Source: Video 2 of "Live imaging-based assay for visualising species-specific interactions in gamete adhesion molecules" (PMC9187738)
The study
The authors introduce adhesion molecules into cultured animal cells and film the cells live, to develop an assay for studying how gamete adhesion molecules interact. They use BHK (baby hamster kidney) cells because these are motile, meet each other often, and do not spontaneously adhere or fuse.

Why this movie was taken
Before testing gamete proteins, they tried a somatic adhesion molecule, E-cadherin, which can bind to itself on another cell, so only one gene has to be transfected. BHK cells express mouse E-cadherin fused to GFP, without an inducible system. The single greyscale channel shows E-cadherin-GFP (brighter means more of it). Spinning disk confocal, cells kept at 37 °C and 5% CO2; one frame every 6 min; the printed clock (h:min from the start of observation) runs from 00:00 to 11:48. The bar is unlabelled in the frames; it is 20 µm in the matching figure, and probably the same here.

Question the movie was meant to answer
Where is E-cadherin-GFP in these cells, and does its distribution change over time as cells move and meet or separate?

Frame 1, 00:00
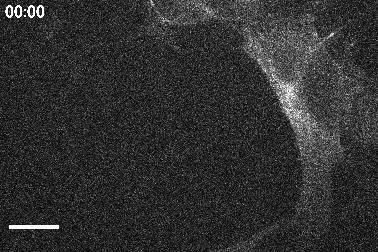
BHK cells are fibroblast-like, motile cells that normally meet and part without adhering, so mouse E-cadherin-GFP gives them an adhesion system they otherwise lack. E-cadherin spans the membrane: its calcium-dependent outer domains bind E-cadherin on a neighbour, while its tail, through catenins, can couple to actin. In epithelia, this binding traps and clusters mobile cadherin at contacts, and endocytosis and recycling keep the pool turning over. The movie asks whether a similar redistribution occurs here as cells meet and separate; because the molecule binds itself, both partners must carry it.

At the start, most of the E-cadherin-GFP is spread through the expressing cells rather than concentrated in a strong, continuous junction. A long, stretched cell carries diffuse signal along its body and thin extensions, with a broad, brighter patch where it narrows. That patch is probably protein in the secretory pathway, thicker cytoplasm or overlapping cells. Short, sharper lines near the upper cells could be early contacts, but folded edges or thin protrusions would look similar. Fainter signal alongside suggests neighbours with less E-cadherin. The large dark area may be bare substrate or hold untransfected cells, which GFP cannot reveal.

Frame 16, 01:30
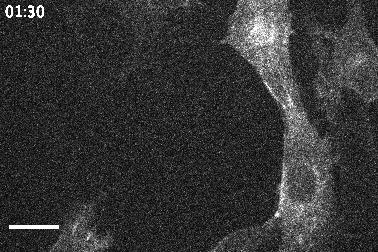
The expressing cells are crawling and meeting, and E-cadherin-GFP is beginning to sharpen at some of their borders. The elongated cell carries its nucleus, a signal-poor oval, some 30 µm along its axis between about 00:30 and 01:12, then nearly stalls. A side protrusion is extended and withdrawn on the way. A brighter cell follows behind, and from about 01:00 thin lines sharpen where the two narrow and meet. By 01:30 a cell at the other end also touches it, with a bright spot at the corner. Homophilic binding trapping mobile cadherin would explain both, though folded or overlapping membranes could add signal, and the bright line also runs along the free edge.

Much of the protein remains inside: the rim around the nucleus is probably ER and nuclear envelope, and the follower's central patch probably Golgi. The original bright patch did not persist, so it was probably thick or overlapping cytoplasm rather than a junction.

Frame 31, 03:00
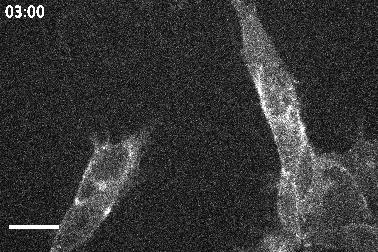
The cells are turning end-to-end meetings into broader side-by-side contacts, and E-cadherin-GFP follows those shifting borders. By 01:42 a fainter cell meets the bright follower through a thin, bright bridge, which shrinks to a spot by 02:12 as the gap between them closes. The follower then advances roughly 20 µm alongside or over its neighbours, and long lines sharpen where they meet. By 02:36-02:42 a second signal-poor oval below its bright patch shows that another cell probably lies between it and the elongated cell, whose own nucleus is leaving the field. A transverse line beyond that nucleus strengthens between 01:48 and 02:12, probably a border with the next cell. Trapping by homophilic binding fits these changes, yet the cells keep sliding, so the contacts must be remodelling or still weak. Bright outer edges warn that folded or edge-on membrane contributes too.

Separately, expressing cytoplasm advances about 30 µm into the open area behind spiky protrusions. A transverse line between two signal-poor ovals, clear at 02:42 and bright mainly at its ends by 03:00, suggests two cells travelling in tandem, though a nuclear rim and Golgi within one cell could look similar.

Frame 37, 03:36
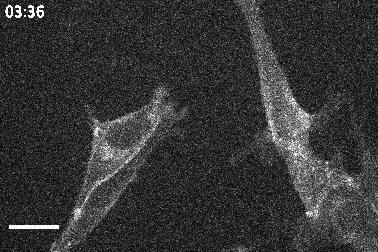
The leading cells in the open area build this movie's clearest junction so far, while contacts in the other group keep being rearranged. The short internal line seen at 03:00 lengthens obliquely and by 03:18-03:24 becomes a continuous line, tens of micrometres long, between the leading cell and a fainter partner along its flank. This settles the earlier doubt: they are two cells, and the nuclear rim and probable Golgi patch lie separately within the leader. The leader's nucleus advances about 13 µm as the line extends, so the contact survives movement. The partner's outer free edge gives no distinct line and the leader's own free flank is weaker than the contact, as expected if homophilic binding concentrates cadherin. Two apposed membranes would also brighten it, and the leader's front edge is about as bright.

In the other group, the original elongated cell has left or slipped under its neighbours, and its faint cytoplasm withdraws as the long side-by-side line fades. A cell between the bright follower and a broad, fainter neighbour becomes the new link: a short bright segment appears on that neighbour's edge by 03:12 and shifts along it. The follower, now stretched out by a long trailing process, extends protrusions first from one flank, then from the other, probably probing for a new direction.

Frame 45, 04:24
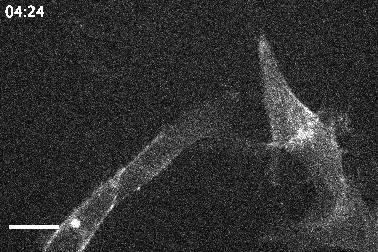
The leading pair swaps order, and its junction is remodelled rather than kept as a fixed plaque. Their line is strongest and longest about 03:42; by 03:54 the former leader has pulled its front back, and its nucleus retreats nearly 30 µm by 04:06 while the fainter partner advances past it. As they slide, the long border shortens to an oblique end-to-end contact by 04:18. Cadherin turnover would allow this, though the loss of overlap alone would shorten the line. The retracting cell's tip and free edge brighten too, probably through membrane folding. A compact bright body sits just outside its flank at 04:12 and over the cell by 04:24, so it is more likely a shed or adhering membrane fragment than protein internalised from the junction.

In the other group, the arched border below the intermediate cell, sharp at 03:42, is lost by 04:18, when a bright transverse line marks the follower's boundary with that intermediate cell. The follower's long process then withdraws at least 17 µm within 6 min, suggesting sudden substrate release; it is now the brightest cell of the group. The partner's spreading front nearly reaches it, perhaps already by a thread.

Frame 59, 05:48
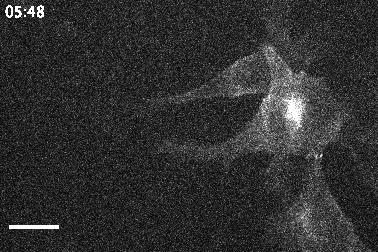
The leading pair comes apart while its former partner joins the other group, so E-cadherin-GFP can accumulate at a contact without keeping these cells together. Their border shrinks to a short bright segment at 04:36, then draws out into a tether tens of micrometres long that is still intact at 05:06 and gone by 05:12. Opposing traction probably overcame adhesion or pulled a trailing tail free; the frames cannot show which side failed, and bunched membrane could also brighten the tether.

Meanwhile, the partner's front meets the brighter cell, the former follower, enclosing a gap that closes by about 05:00, and the facing edge sharpens by 05:18. A separate fainter cell stays linked to the group through bright puncta at its process tip, present from 04:42 as the two pull apart and carried about 14 µm toward the group between 05:06 and 05:48. They are far brighter than the faint cell's free edges, so this lasting, mobile contact looks adhesive.

The brighter cell's transverse band thickens, turns and compacts into a patch beside a probable nucleus. It may combine cell overlap with Golgi protein, so it is not clearly a junction. The group also extends a broad protrusion into open space.

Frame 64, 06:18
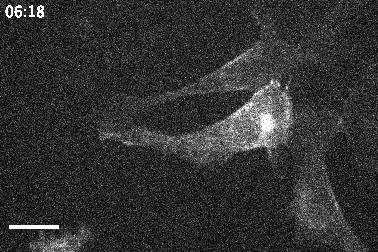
The brighter cell polarises toward the open area and pulls out of the group, and its cadherin contact with the faint cell below fails. Its front extends about 25 µm in 30 min. A dimmer sheet behind the bright patch, its own thin rear or what remains of a neighbour, shrinks from 05:54 and is nearly gone by 06:12, and the cell is left with a bright, rounded rear and short spikes, probably retraction fibres. The puncta at the lower cell's tip weaken at 05:54 and are lost by 06:00, before most of this withdrawal. The cadherin clusters may therefore have dispersed or been internalised before traction parted the cells, though puncta leaving the focal plane would look the same. A faint lamella of the lower cell still lies against the rear at 06:18. The punctate contact, first seen at 04:42, held for over an hour.

The bright patch travels about 12 µm with the cell and ends well inside its edges, which favours Golgi over a junction or overlap. The cell stays joined to the upper cell, the former partner of the leading pair, at a bright corner, most distinct at 06:00-06:12, so contacts on one cell can be lost and kept independently. The upper cell's trailing process has re-extended as a dim front that by 06:18 spreads close to the brighter cell's new front. Another expressing cell enters below.

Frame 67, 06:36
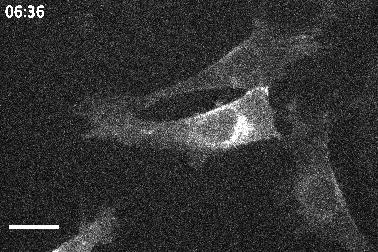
The brighter cell keeps migrating away from the faint cell below, whose thin lamella still lies against its rear at 06:24 and is clear of it by 06:36. Its organelles now show plainly that much of its E-cadherin-GFP is internal. The nucleus appears as a signal-poor oval, with the bright patch curved against its rear side; the two move forward together, the patch by about 10 µm. This strengthens the Golgi reading, although the patch trails the nucleus rather than leading it.

The rounded, bright rear flattens and turns slightly concave between two corners by 06:30, and its rim dims. That rim was therefore probably folded membrane left by recoil. The upper corner, still against the upper cell, stays bright, which fits retained homophilic adhesion.

At the front, both cells' dim lamellae now meet or overlap, enclosing the gap between them, yet only a short bright segment, seen from 06:24, lies there and no continuous line forms. Cadherin may be sparse or still unclustered. By contrast, the edge facing the gap is bright without a visible partner, so brightness alone does not identify adhesion.

The newly arrived cell below advances about 13 µm toward the group.

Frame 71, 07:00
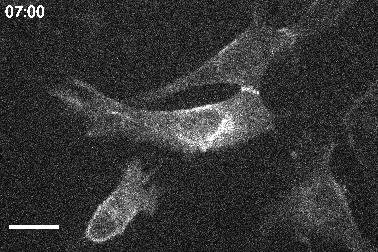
The brighter cell and the upper cell keep their contact and tighten it while both are moving. The bright corner becomes a short, sharp line, about 7 µm long, with cytoplasm on both sides, and it shifts about 5 µm with the cells. From 06:48 to 07:00 its E-cadherin-GFP is more than twice that of the two cells' adjoining free rear edges combined, so local homophilic trapping is a better explanation than two stacked membranes or membrane left by recoil. The brighter cell's lower rear corner is lost between 06:54 and 07:00, leaving that end rounded.

At the front, the merged lamellae split into narrow prongs and advance about 12 µm. The short segment in their overlap lengthens into an oblique line by 06:48, perhaps a new contact or a fold. The probable Golgi patch spreads along the nucleus's rear and lower side.

The newcomer below pushes its front about 20 µm, then pulls in its rear by at least 10 µm after 06:54, probably by sudden substrate release; it has not yet visibly touched the group. The faint cell that lost its contact withdraws its thin process.

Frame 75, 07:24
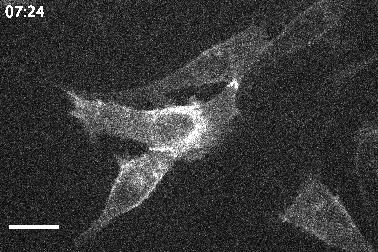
The newcomer reaches the brighter cell and the two appear to start an E-cadherin contact within minutes. Its protrusions broaden into a front that has nearly closed the gap by 07:12 and meets the brighter cell's flank at 07:18. There, a short bright segment becomes a sharp line about 10 µm long by 07:24. Homophilic trapping would explain this fast build-up, but overlapping edges and the perinuclear pool next to the line also add signal. The newcomer's rounded rear meanwhile draws out into a thin tail.

The brighter cell's nucleus advances about 12 µm with the probable Golgi crescent behind it. Its rear holds until 07:18, then pulls in roughly 12 µm, probably through substrate release. The contact with the upper cell breaks into puncta, then compacts into one bright corner that moves with the cell: a remodelled adhesion, not a lost one. Its front prongs merge and stall, and the oblique line there disappears, so that was at most a transient contact or a fold.

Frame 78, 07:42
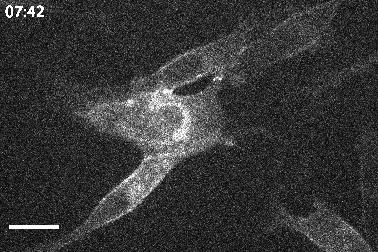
The brighter cell stops advancing and spreads between its two neighbours, but touching more membrane does not yield stronger E-cadherin lines. Against the newcomer, the line peaks about 07:30, stays distinct at 07:36 as the probable Golgi crescent pulls clear of it, then fades by 07:42 although the cells still touch along a longer front. Some of the earlier build-up was therefore probably perinuclear signal and edge overlap; cadherin dispersal, endocytosis or a focus shift could explain the later dimming.

The gap beside the upper cell shortens from roughly 30 to 17 µm, mainly as its front end closes. The old bright corner moves about 7 µm with the cells and breaks into weaker puncta, while a bright spot forms at the gap's other end: patchy adhesion or membrane overlap.

The brighter cell's front prong withdraws by 07:30, while its nucleus barely moves. A process grows along its rear flank in line with the newcomer's long body, so it is at least partly the newcomer sliding along the brighter cell rather than turning back from it. Contact inhibition could explain the brighter cell's stall, but in neural crest E-cadherin suppresses that response (PMC4552721), and traction from two neighbours would serve as well.

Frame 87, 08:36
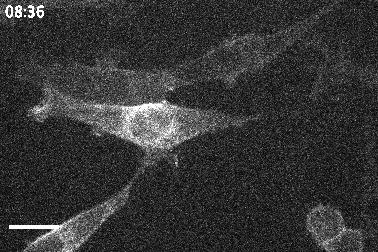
The brighter cell and the upper cell close the gap between them and build one of the strongest cadherin borders so far; unlike at 07:42, wider contact now goes with a stronger line. By 07:54-08:00 a continuous line replaces the patches, and at 08:12-08:18 its bright part spans about 30 µm, probably through homophilic trapping as the cells align. Perinuclear protein, probably Golgi, lies against the middle of the line and inflates it; beyond the nucleus the line is only modestly stronger than the two cells' free edges together. At 08:36 it is still sharp, though shorter at its rear end. The upper cell also borders a second elongated cell, beside it since about 07:00: their short line at 07:54-08:00 narrows to a tip by 08:12.

The newcomer pulls away. Its process, stretched along the brighter cell's flank until about 08:06, recoils with a bright spot on it at 08:12-08:18, and the broad contact thins to a faint strand by 08:36.

The separate faint cell is round by 07:54 and two round cells by 08:06, probably division. The daughters stay apposed with a thin E-cadherin-GFP line between them, though two stacked membranes could suffice.

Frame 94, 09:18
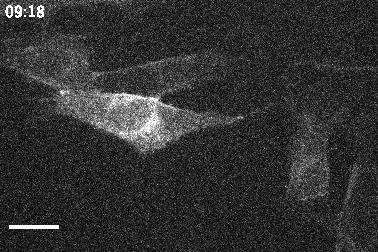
The brighter cell exchanges partners, rebuilding its cadherin border rather than preserving it. Its last thread to the newcomer, still visible at 08:48, is broken by 08:54 as the newcomer withdraws. The upper cell backs away along the flank, and the old line loses definition; by 09:18 this contact is mainly a bright spot at the brighter cell's end, which has itself pulled in about 10 µm. The second elongated cell advances into the vacated place, and a sharp line about 20 µm long forms beside the nucleus by 09:18. Perinuclear signal, probably Golgi, now surrounds much of the nucleus and is brightest on the side away from this border, so homophilic trapping is a better explanation here than at 08:36, although the line continues onto the free edge.

The presumed daughters flatten by 09:00, supporting division. They stay joined at their tails until 09:12, then part by 09:18, so any E-cadherin adhesion, or a residual cytokinetic bridge, yields to their migration. A faint strand now links the brighter cell's bright tip toward one daughter, possibly an exploratory contact.

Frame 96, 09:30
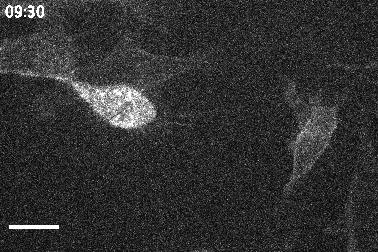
The brighter cell probably enters mitosis, so it gives up its spread shape and most of its E-cadherin contact. Its nucleus, still outlined at 09:18, loses its clear rim by 09:24 as the cell narrows to a spindle, and by 09:30 the cell is a teardrop. The tip pointing toward the earlier daughter accelerates inward, by about 11 µm and then 23 µm, leaving a faint strand, probably a retraction fibre. The probable Golgi signal around the nucleus is replaced by signal throughout the body, with a narrow, oblique dark band that could be aligned chromosomes excluding the GFP. In cultured human cells the Golgi spreads to encircle the nucleus in G2 before it breaks up (PMC7290758), so the preceding ring also fits. Nuclear envelope breakdown, Golgi dispersal and cortical rounding would explain the change, though detachment alone could round the cell. Thickening, rather than new synthesis, probably raises the brightness.

The sharp border with the second elongated cell is no longer distinct, but a bright stalk still anchors the cell at the upper cell's edge, where retained cadherin adhesion or folded membrane is possible. The extended tip never made a lasting contact with the daughter, whose body shifts roughly 15 µm behind narrow prongs as its broad end draws into a tail.

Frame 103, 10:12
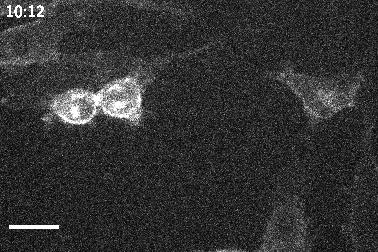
The brighter cell divides, confirming the mitosis I inferred, and its daughters rebuild their secretory organelles while staying joined. Its stalk to the upper cell thins by 09:36, leaving at most a faint strand, so that contact does not hold through rounding. The body becomes two lobes by 09:42, probably as an actomyosin furrow constricts it. Until 09:48 E-cadherin-GFP fills both lobes; by 09:54 it marks their rims around signal-poor centres, and by 10:12 clear nuclei lie beside bright internal patches. Nuclear envelope and Golgi reassembly would explain this.

The lobes lie against each other along a broad, flat interface at 09:48-09:54, no brighter than their outer rims, so it shows no extra cadherin there. It narrows by 10:00 to a compact bright spot, which persists as both daughters begin respreading through corners and small protrusions. Homophilic adhesion may hold them, but a cytokinetic bridge with bunched membrane fits equally well. Their free rims are also bright, showing that surface cadherin is not confined to the contact.

The earlier daughter pulls in its tail, mainly after 09:48, and spreads a broad two-cornered front. Another faint cell enters from below.

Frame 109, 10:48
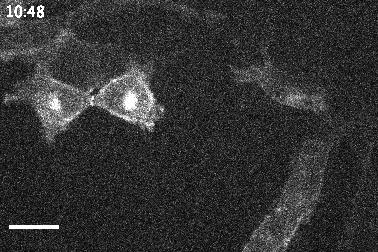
The two daughters respread and pull in opposite directions, yet they stay joined, while each gathers its internal E-cadherin-GFP into one compact patch. By 10:48 they form a taut bow tie: broad, ruffled outer fronts taper to one small point of contact. The patches move from roughly 17 to 30 µm apart and sharpen mainly after 10:24, each lying on the outer side of a signal-poor nucleus. This fits Golgi reassembly facing the direction of migration, as often seen in fibroblasts.

The contact stays a short bar across the cell axis until about 10:42, then looks like weaker puncta. Its orientation slightly favours cadherin adhesion over a stretched cytokinetic bridge, though a short bridge remains possible. It does not broaden as the cells flatten, so opposing traction probably limits it.

The earlier daughter withdraws one corner by 10:30 and extends the other about 17 µm toward this pair, so its two-cornered front has resolved into one direction. The faint cell from below advances over 20 µm almost to it, without an evident cadherin line.

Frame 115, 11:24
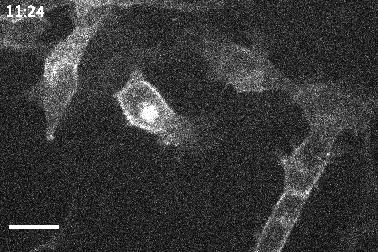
The daughters finally separate, and new cadherin borders appear between cells following one another from below. The daughters' contact narrows to a bright neck by 11:06, draws out into a thread about 8 µm long at 11:12 and has parted by 11:18. A stretched cytokinetic bridge or a membrane tether pulled from an adhesion would look alike, so my slight preference for adhesion is not strengthened. One daughter keeps its compact, probable Golgi patch toward a dim lamella that spreads into the open area after 11:12; its sister elongates toward the upper cells, and its patch diffuses.

Below, an oblique line visible by 11:00 shortens and turns into a transverse border about 12 µm long by 11:24, moving forward with two cells in tandem. Signal continuing on both sides would fit homophilic trapping, though two stacked membranes could also give the line; the contact evidently tolerates migration. The dimmer cell ahead, with its own signal-poor nucleus at 11:06, meets the leader at a bright spot at 11:00 and a V-shaped border by 11:12, which then loses definition as it spreads against the earlier daughter's tail. Both it and that daughter carry little signal, perhaps too little for a clear line between them.

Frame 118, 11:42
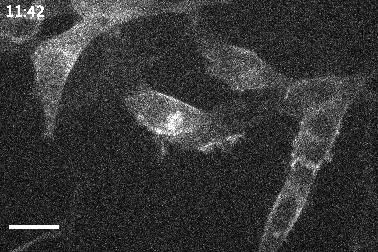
The daughter facing the open area now migrates persistently away from its sister. Its front extends nearly 20 µm and its probable Golgi patch advances about 11 µm, while its rear follows by only about 4 µm, so the cell stretches. Its rear rim fades by 11:42, fitting relief of folded membrane as the cell flattens. The leading edge brightens at 11:30, blurs at 11:36 and sharpens again at 11:42 with no visible partner there, so this is probably ruffling rather than adhesion.

The tandem cells keep their transverse cadherin border while carrying it forward about 12 µm. It bows, then becomes kinked and patchy, but lasts, so contact and shared migration are compatible when both cells move the same way. The line is only slightly stronger than the same cells' single free edges and weaker than two of them together, so its brightness does not by itself show extra trapping. The dim cell ahead no longer shows a clear border with the leader, and the two now overlap or blend. A faint line about 5 µm long appears where it meets the earlier daughter's tail, perhaps a new contact.

The sister broadens against the upper cells without a distinct border, and its tail tip stays anchored.

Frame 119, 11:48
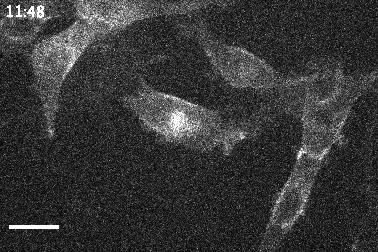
The tandem cells carry their E-cadherin border forward another 4 µm or so, and it becomes more continuous, with its brightest cluster at one corner. The kinked, patchy state at 11:42 was therefore remodelling rather than failure. Homophilic trapping is plausible, but the line still does not exceed what two stacked free edges would give, so persistence during movement is better evidence of adhesion here than brightness. Ahead of it, the faint 5 µm line is gone, so it was not a stable contact. A strand now runs from the earlier daughter's tail along the dim front cell, and curved lines appear where that cell and the leader overlap; folds or overlapping membranes are as likely as new adhesion.

The migrating daughter's bright leading edge collapses within 6 min into a spot and a small prong, supporting ruffling. Its probable Golgi patch barely moves, so its advance has slowed, while the sister stays anchored by its tail tip.

Overall, E-cadherin-GFP concentrates at some contacts and redistributes as cells meet, slide and part, but much remains internal or on free edges, and most contacts are temporary.

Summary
BHK cells normally meet and part without adhering. Mouse E-cadherin-GFP lets expressing neighbours bind homophilically, which probably traps mobile cadherin where they touch, while traction and turnover rearrange the contacts. At 00:00 the protein was mostly diffuse. Moving cells then formed sharper borders, including a long line at 03:24-03:42 that shortened as partners slid and was drawn into a tether lost by 05:12. Puncta linking a faint cell to the group lasted from 04:42 to 05:54 and were gone by 06:00, before most of the brighter cell's rear withdrew. That cell tightened a short contact with the upper cell (07:00), gained a newcomer (07:24), built a roughly 30 µm border with the upper cell (08:12-08:18), then lost the newcomer (08:54) and made a border with a second elongated cell (09:18). It rounded and divided (09:24-09:42). Its daughters re-formed nuclei and probable Golgi by 10:12, respread, and parted by 11:18. Two tandem cells carried their border forward until 11:48. Throughout, much cadherin stayed internal, in a probable ER and Golgi pool.

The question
E-cadherin-GFP lies in the cytoplasm, around the nucleus, in a probable Golgi patch, along free edges and at some contacts, and its distribution changes as cells meet and separate. The movie answers this partly: redistribution is clear, but its cause is not. The best evidence for contact enrichment is the short line at 06:48-07:00, more than twice the two cells' adjoining free edges combined, and the puncta at 05:12-05:36, far brighter than the faint cell's edges. The line at 03:24-03:42 exceeds the flanking free edges, but the leader's front matches it. Perinuclear signal inflates the lines at 07:24 and 08:12, and the tandem border at 11:30-11:48 is no brighter than two stacked edges would be. Loss on separation shows at 05:12, 06:00 and 11:18. With no membrane marker or binding-dead cadherin, and partners of uneven expression, homophilic trapping remains an inference.

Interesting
1. The brighter cell gave up its cadherin borders when it rounded (09:18-09:36). Some cultured mammalian epithelial cells keep junctions through mitosis, whereas tall fly wing cells, which round strongly, lose E-cadherin (PMC7132200). Extensive rounding, or poor actin coupling of BHK contacts, may explain the loss. I am confident of the division, less so of the cause, from one cell. Test: image catenins and actin through many divisions, with a chromosome marker, with and without Rho-kinase inhibition.

2. The tandem border outlasted its kinking at 11:42, while cells pulling apart lost theirs. Contact lifetime may depend on traction direction more than cadherin amount: this lasting border was not especially bright. Confidence is low to moderate, since the movie ends with the border intact. Test: relate lifetime to relative velocity and expression, using traction microscopy or a myosin inhibitor.

3. The probable Golgi patch trailed the nucleus in the brighter cell (06:36, 07:24), largely ringed it before division (08:42-09:06), and lay compact on the outer, leading side in its respreading daughters (10:48). In human RPE1 cells the Golgi is compact in G1 and encircles the nucleus in G2 (PMC7290758), so cell-cycle stage may explain the shape, and contacts or migration history the side; either could steer cadherin delivery. Confidence is low. Test: add Golgi, nuclear and cell-cycle markers and track orientation in isolated and touching cells.

